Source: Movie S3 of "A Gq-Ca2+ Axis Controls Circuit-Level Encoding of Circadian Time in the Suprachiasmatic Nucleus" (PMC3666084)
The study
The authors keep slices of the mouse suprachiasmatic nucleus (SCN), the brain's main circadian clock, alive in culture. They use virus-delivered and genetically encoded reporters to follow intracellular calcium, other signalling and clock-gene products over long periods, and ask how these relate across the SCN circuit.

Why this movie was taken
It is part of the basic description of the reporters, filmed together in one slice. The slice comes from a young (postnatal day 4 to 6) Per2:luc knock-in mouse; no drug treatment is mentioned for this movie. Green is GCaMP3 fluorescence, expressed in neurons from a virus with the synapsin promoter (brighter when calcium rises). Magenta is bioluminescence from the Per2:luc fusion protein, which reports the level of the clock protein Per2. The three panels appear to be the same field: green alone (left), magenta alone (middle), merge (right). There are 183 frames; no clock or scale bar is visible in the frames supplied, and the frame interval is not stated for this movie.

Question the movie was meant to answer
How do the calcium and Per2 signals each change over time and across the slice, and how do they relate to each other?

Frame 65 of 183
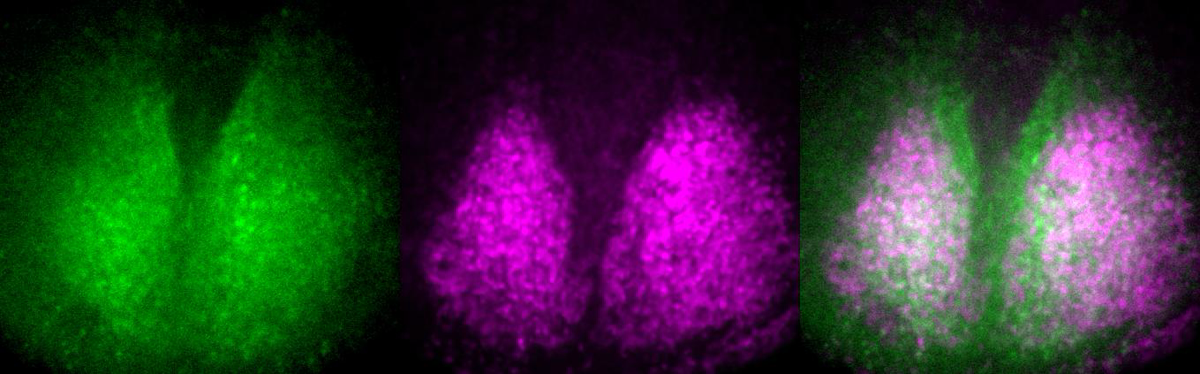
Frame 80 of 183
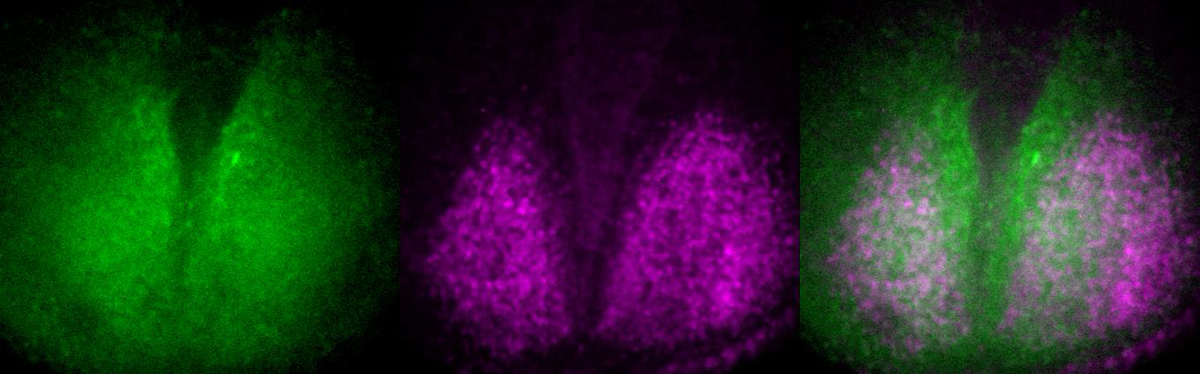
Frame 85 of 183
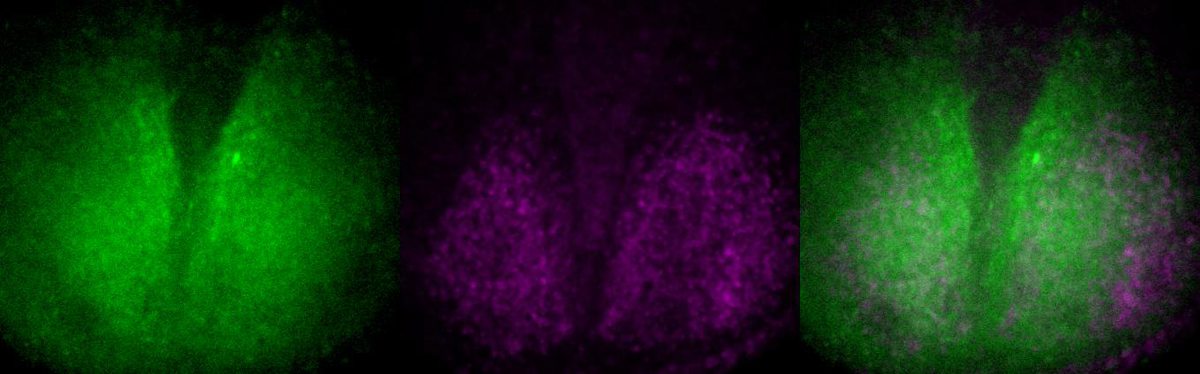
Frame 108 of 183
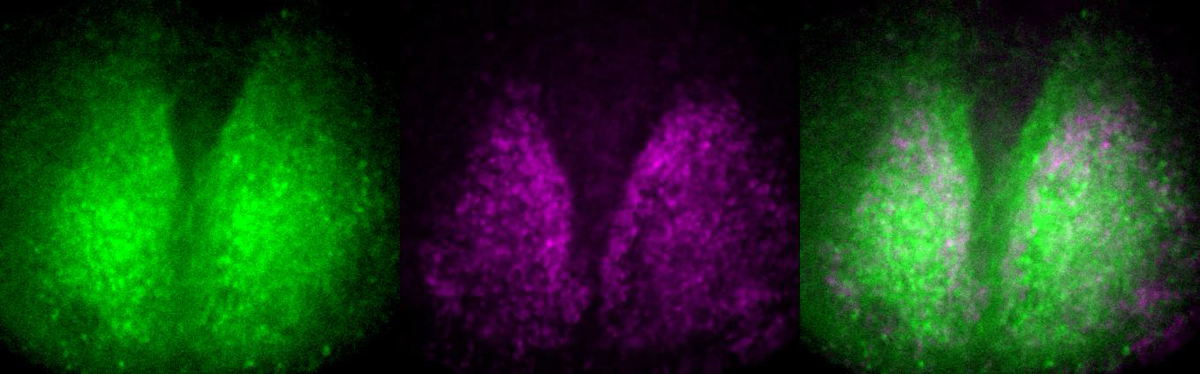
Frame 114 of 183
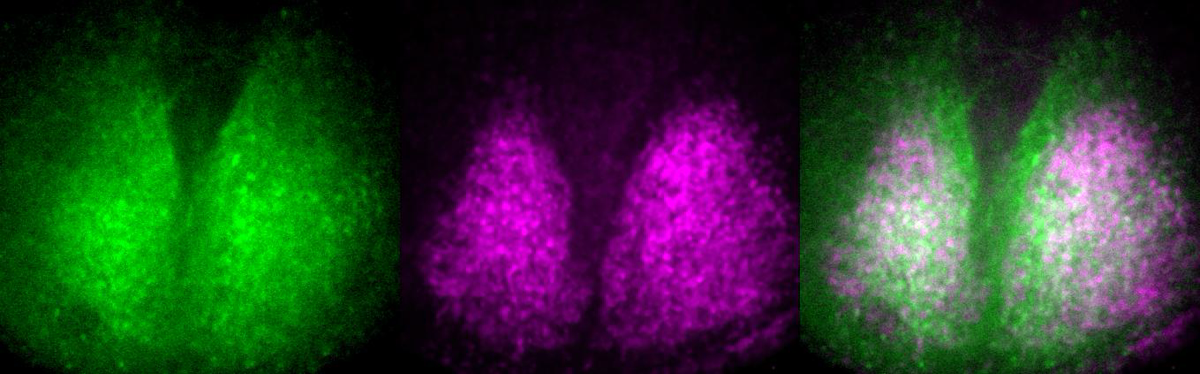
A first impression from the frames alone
Marginal calcium rises at the local PER2 trough, far earlier than the central calcium pulse. Frames: GCaMP3 recovers first in the paraventricular band while PER2 is still falling or at its trough (about frames 40-43, 89-94, 137-141, and starting again at 183). The central somata pulse some 17 frames later (peaks near 61, 110, 157). In the centre calcium leads the PER2 peak by about 10 frames. The margin's first maximum leads its own PER2 peak by about 20. The spread of calcium timing is thus larger than the PER2 trough spread of about 7 frames. Inference: the calcium-to-PER2 relation is not one fixed intracellular delay. Marginal calcium may be set by local circuit input rather than by the cell's own clock phase. The main caution is that out-of-focus light and neuropil may distort the marginal waveform.

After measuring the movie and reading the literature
Clock's inner edge raises calcium hours early
In one cultured slice of the mouse brain clock, part of a thin strip beside the third ventricle raises its calcium about 8-9 hours before the rest of the clock, although its clock protein PER2 peaks only about 4-6 hours ahead, so the delay from calcium to PER2 looks longer at this edge once scattered light is removed.

The suprachiasmatic nucleus does not light up all at once: PER2 appears first in a strip along the third ventricle. The question was whether calcium in that strip runs ahead by the same amount, or by more.

The cause cannot be tested in this movie, and the effect depends on removing scattered light. Uncorrected, the strip's highest calcium value coincides with the centre's, at frames 61, 110 and 157, and only 6 of 57 spots are early in all three cycles while 21 are late. A cosine fit even gives the strip a slightly shorter lag.

The early hump itself is plain. Frames 45, 93 and 142 minus the preceding lows leave a thin band along both ventricular edges, on the strip where PER2 is earliest. The dark ventricular gap carries 24-25% of the central pulse in both channels, so haze is large and the later peak is largely borrowed. Subtracting a quarter of the central calcium trace puts the strip's calcium at 42-43, 93 and 142 in both nuclei; PER2, corrected by 0.2-0.3, peaks at 60-62, 108-109 and 156-157. At a weight of 0.2, 24 of 57 strip spots are early in all three cycles, against 23 of 602 elsewhere, and their median lag is 15 frames, or 7.5 h at 30 minutes per frame. The centre's lag is 10-11 frames. Seven of ten tiles agree at 0.2, all ten at 0.3, and four of four control regions keep the central timing. However, 33 of 57 spots do not qualify, and 171 of 602 spots elsewhere also have a lag of 13 frames or more.

So a single calcium-to-PER2 delay does not describe this slice well. Whether local circuit input, the cell's own clock or cell type sets the early calcium is open. The match with the early-PER2 strip fits a clock or cell-type account as well as a circuit one. Two calcium peaks a day in the same cells also remain possible.

The source paper reports that the calcium wave starts beside the ventricle, but gives one slice-wide lag of 4.8 h, judged by eye. Noguchi 2017 already describes a dorsomedial minority with deviant calcium-to-PER2 phase, Patton 2020 an early rise in dorsomedial lip neurons, while another study maps the medial border as late. What is left is modest: the bilateral extent of the band and its corrected lag, in one slice. No other opened movie carries calcium. Sectioned imaging with per-cell lags, in more slices, would settle it.

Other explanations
1. Scattered central light creates the early hump. For: the gap carries 24% of the central pulse. Against: the centre has little signal at that time; the hump sharpens with subtraction; lateral and ventral controls do not change. ~5%.

2. Local-contrast inversion. For: early spots dip at 61, 110, 157, and it may explain some of the 31 non-band spots. Against: the raw signal rises 13-16 counts, and 24 of 57 band spots are early without high-pass filtering. ~5% as the whole cause.

3. Fixed lag with mixed signals. For: PER2 also moves earlier with correction, and cosine lags are near-uniform. Against: even k=0.4, which drives PER2 negative, leaves PER2 at 59-60, 107-108, 155 against calcium 42-43, 93-94, 142, i.e. 13-18 frames. ~12%.

4. Waveform rather than phase: an early ramp cut short or overtaken, or two calcium peaks a day in the same cells. Over-subtraction could remove a true second peak. Compatible with the data, not separable in widefield. ~30%, as an alternative description of the same hump.

5. Glia, ependyma or autofluorescence. Synapsin promoter argues against. ~5%, untested.

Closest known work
Nearest: PMC5562299 (Noguchi 2017; opened at passages; its figures not seen). GCaMP3 with PER2::LUC in SCN slices. Calcium leads PER2 by ~4-6 h in most cells, relatively uniformly; a minority of dorsomedial cells have calcium antiphase to or lagging PER2, through calcium rather than PER2 phasing. It also mentions two daily calcium peaks. Same: site, reporters, break of a fixed lag. Differs: a minority, antiphase or lagging; here a bilateral band with a ~7-10 h lead. Antiphase (12 h) is not far from that, so the two may be one phenomenon.

PMC7341843 (Patton 2020; opened at passages): VPAC2-cell calcium shows 'an early rise in a small number of dorsomedial lip neurons'. No local lag in the passages read.

PMC5290527 (2017; opened at passages): calcium leads PER2 by ~6 h on average; endogenous and network components; region-dependent lag in Cry1/2 knockouts. It reports the narrow medial border as phase-delayed, which speaks against generality.

PMC11217450 (opened): calcium wave enters at the dorsal tip, then ventromedial, then global; no PER2 comparison in the passages read. PMC10765503: dorsal calcium leads. PMC10465001: AVP before VIP in vivo. PMC8521297: nothing closer.

Left as new: extent of the early band in both nuclei, and a haze-corrected lag for it, in one slice.

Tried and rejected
NMF with three components did not isolate the band. Cosine lag map: uniform or slightly shorter at the margin, against the reading; haze adds the central pulse. Cosine phases of local-contrast spots were widely scattered; replaced by selection in one cycle and test in later ones (25 early in cycle 2, 20 again in cycle 3, 16 in cycle 4), and by unselected, unfiltered spots. First per-spot script failed on a fitting error. Haze weights of 0.4 and above drive PER2 negative and were rejected. A garbled tile count in the first version is corrected here.

